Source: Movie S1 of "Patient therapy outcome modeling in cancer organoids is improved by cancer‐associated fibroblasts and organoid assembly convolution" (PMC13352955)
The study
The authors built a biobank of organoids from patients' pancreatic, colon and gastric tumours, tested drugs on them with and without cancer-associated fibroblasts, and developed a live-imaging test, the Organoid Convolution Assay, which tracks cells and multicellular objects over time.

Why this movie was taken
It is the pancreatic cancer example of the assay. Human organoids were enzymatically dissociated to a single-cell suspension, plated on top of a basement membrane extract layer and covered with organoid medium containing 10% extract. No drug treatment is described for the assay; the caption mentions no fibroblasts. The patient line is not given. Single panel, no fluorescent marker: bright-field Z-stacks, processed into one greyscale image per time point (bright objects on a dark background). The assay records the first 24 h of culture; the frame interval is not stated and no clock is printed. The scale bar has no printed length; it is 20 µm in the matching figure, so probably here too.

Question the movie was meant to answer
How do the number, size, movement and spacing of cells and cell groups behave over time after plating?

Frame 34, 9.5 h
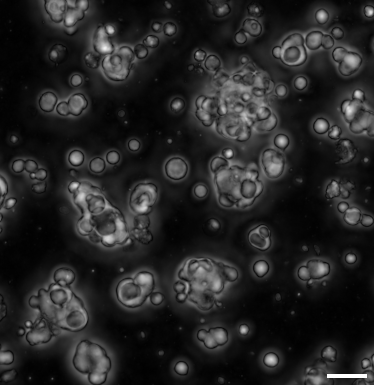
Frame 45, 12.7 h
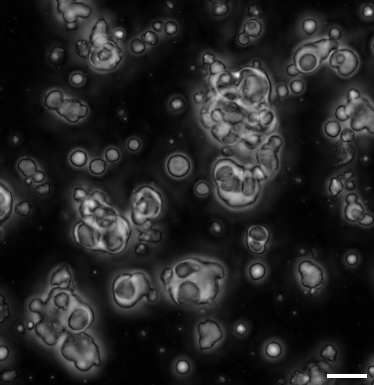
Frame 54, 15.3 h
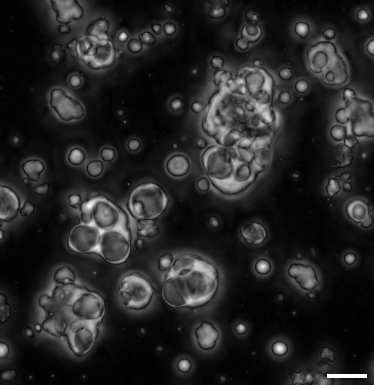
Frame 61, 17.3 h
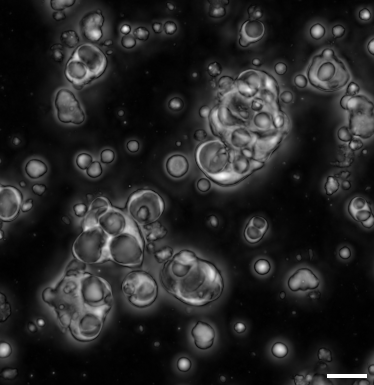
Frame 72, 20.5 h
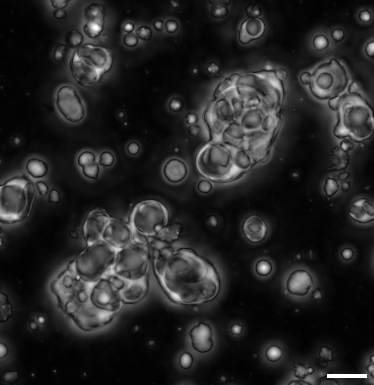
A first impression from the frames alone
One compartment shrinks while its neighbour in the same organoid grows, resembling lumen coarsening. Frames: at about 12.1 h the two round compartments are similar in width. By 13.0-14.2 h the upper one is clearly smaller, and by 15.0-15.3 h it is a tiny ring, while the other widens steadily. A third opens in the newly joined lobe. Note 6 reports a similar pairing in the upper-right oval, where one space narrowed to a slit while the larger persisted. Known: in other tissues, connected microlumens can coarsen, with small high-pressure ones draining into larger ones. Inference: fluid may be redistributed between compartments that never visibly merge. By eye the gain looks larger than the loss, so secretion would also have to contribute. Tilting out of the projection or a shrinking internal cell could mimic this. The notes did not describe this reciprocal change.

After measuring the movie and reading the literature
One organoid cavity shrinks while its neighbour swells
In one clump of human pancreatic cancer cells, one cavity shrank to about a third of its outline area while the one beside it grew by about two thirds, but the earlier record runs the opposite way and the movie cannot show whether fluid passed between them.

The cause cannot be tested here: one processed image per time point gives neither volumes nor a view of any connection, and there is no luminal tracer. What follows concerns one pair of compartments in one organoid.

As dissociated pancreatic cancer cells rebuild organoids, rounded compartments open inside the clumps. In the lower-left mass two lie side by side. The first reader saw the upper one shrink while the other widened. That is real. At frame 43 their outlines are equal (228 and 232 px²); by frame 52 the upper is 76 and the right one 388 (images). Contour uncertainty is mostly a few per cent, and drift is negligible.

The coarsening reading is less secure. The partners began equal, so size gives no direction of flow. The right compartment was growing from frame 39, before the upper one shrank, and its estimated volume growth did not accelerate when the upper drained: 616 px³ per frame before, 385 during, 372 after. Rates during the interval are uncorrelated (r=0.01, n=9). Yet gain nearly balances loss over frames 43-47 (0.91 to 1), so transfer is not excluded.

The longer record runs both ways. At frames 35-39 the right compartment crumpled (180 to 132 px²) while the upper rose. Later a compartment reopened at or near the upper site. All four main declines met a growing partner, but opposite changes were no more frequent than shifted records give (14 of 28 steps, p=0.26).

Some results go against my leading reading of separate filling and leakage. The one solitary cyst measured did not collapse before frame 48. Rates are anticorrelated when the right compartment leads by two frames (r=-0.78), which hints at mechanical coupling, perhaps as another lobe docked. That lag was chosen after looking, and it fails at frames 24-38 (p=0.55) and is weak at frames 38-52 (p=0.04).

None of four other measured pairs shows the relation. One gastric organoid is suggestive but reorients, and the colon movie is covered by tracks.

The source paper measures object area, speed, number and spacing, and Fig. 4 shows only first and last frames; its supplements were unavailable. The nearest paper opened reports whole-organoid inflation and collapse; mouse pancreatic cancer organoids fuse microlumens, and theory predicts coarsening and its reversal. What remains new is one opposed pair in a human pancreatic cancer organoid. I put separate filling at about 40%, drainage and squeezing at 20% each, projection at 15%.

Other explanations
1. Hydraulic coarsening, U draining into R: about 20%. For: reciprocal areas, near-conserved sum f43-47. Against: equal sizes at the start (228 v 232 px²), so Laplace pressure gives no direction; R grew first and did not accelerate; the earlier episode ran the other way; no visible connection. Would require secretion into R to fall just as the drain began. Reversed coarsening through pumping is allowed in theory (PMC8445475), so not excluded.
2. Mechanical coupling, R's expansion or docking of the lower lobe squeezing U: about 20%. For: R's rate leads U's opposite change by two frames (r=-0.78; phase-surrogate p<0.001 for the minimum over 11 lags); absent in 4 of 4 other pairs; lobe touches at about f42-44. Against: lag chosen after looking, one pair; split in halves it holds weakly at f38-52 (r=-0.64, p=0.04) and fails at f24-38 (p=0.55); no force measure.
3. Projection or focus, U tilting, moving in depth or being overlain: about 15%. For: one processed plane, organoid turns after f47. Against: smooth loss with a sharp outline, and the mass is nearly stationary over f43-46 when most loss occurs. Needs the raw stack, not available.
4. U is a vacuole or engulfed cell that shrinks: about 5%; no marker to test.

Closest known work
Nearest: PMC7903752 (opened by keyword): mouse pancreas and human cholangiocarcinoma organoids inflate, suddenly collapse and re-expand. Same: inflate-collapse-refill, as R does at f36-43. Differs: whole-organoid size, no neighbouring pair. Left as new: two neighbouring compartments in one human pancreatic cancer organoid changing in opposite directions, once.
PMC8445475 (opened by keyword): theory of two connected lumens giving coarsening, reversed coarsening, collapse or coalescence. Same: one area curve up, one down. Differs: model only, needs a bridge not seen here.
PMC11269295 (opened by keyword): murine PDAC organoids nucleate, swell and fuse microlumens. Differs: passages returned report fusion, not shrinkage beside a growing lumen.
PMC12238380 (opened by keyword): lumen number falls by fusion in MDCK cysts, pancreatic spheres and epiblasts. Differs: visible merging.
PMC12807866 (opened by keyword): raised permeability shrinks pancreatic organoid lumens; shows leak is a possible route.
PMC8419000 (intestinal inflation-collapse): could not be opened.

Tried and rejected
- Drift, brightness change, repeated frames: none.
- Zero-lag rate correlation as proof of transfer: not significant.
- Opposite-sign episode test: 14 of 28 steps, p=0.26; 12 of 26, p=0.36.
- Two-frame lag: strong overall, but post hoc and lost in the first half; a lead only.
- Same lag test in 4 other pairs: none beyond chance (p 0.20 to 0.93); these series are short (7-20 steps), so weak as controls.
- Solitary cyst: no collapse at f34-47; contour unreliable at f48-49, later structures intrude. This counts against independent collapse, n=1.
- Oval pair: the large compartment grew 96 to about 770 px² while its small neighbour also grew until f48, then they overlapped, so "narrowing to a slit" is better read as overlap or indentation than draining.

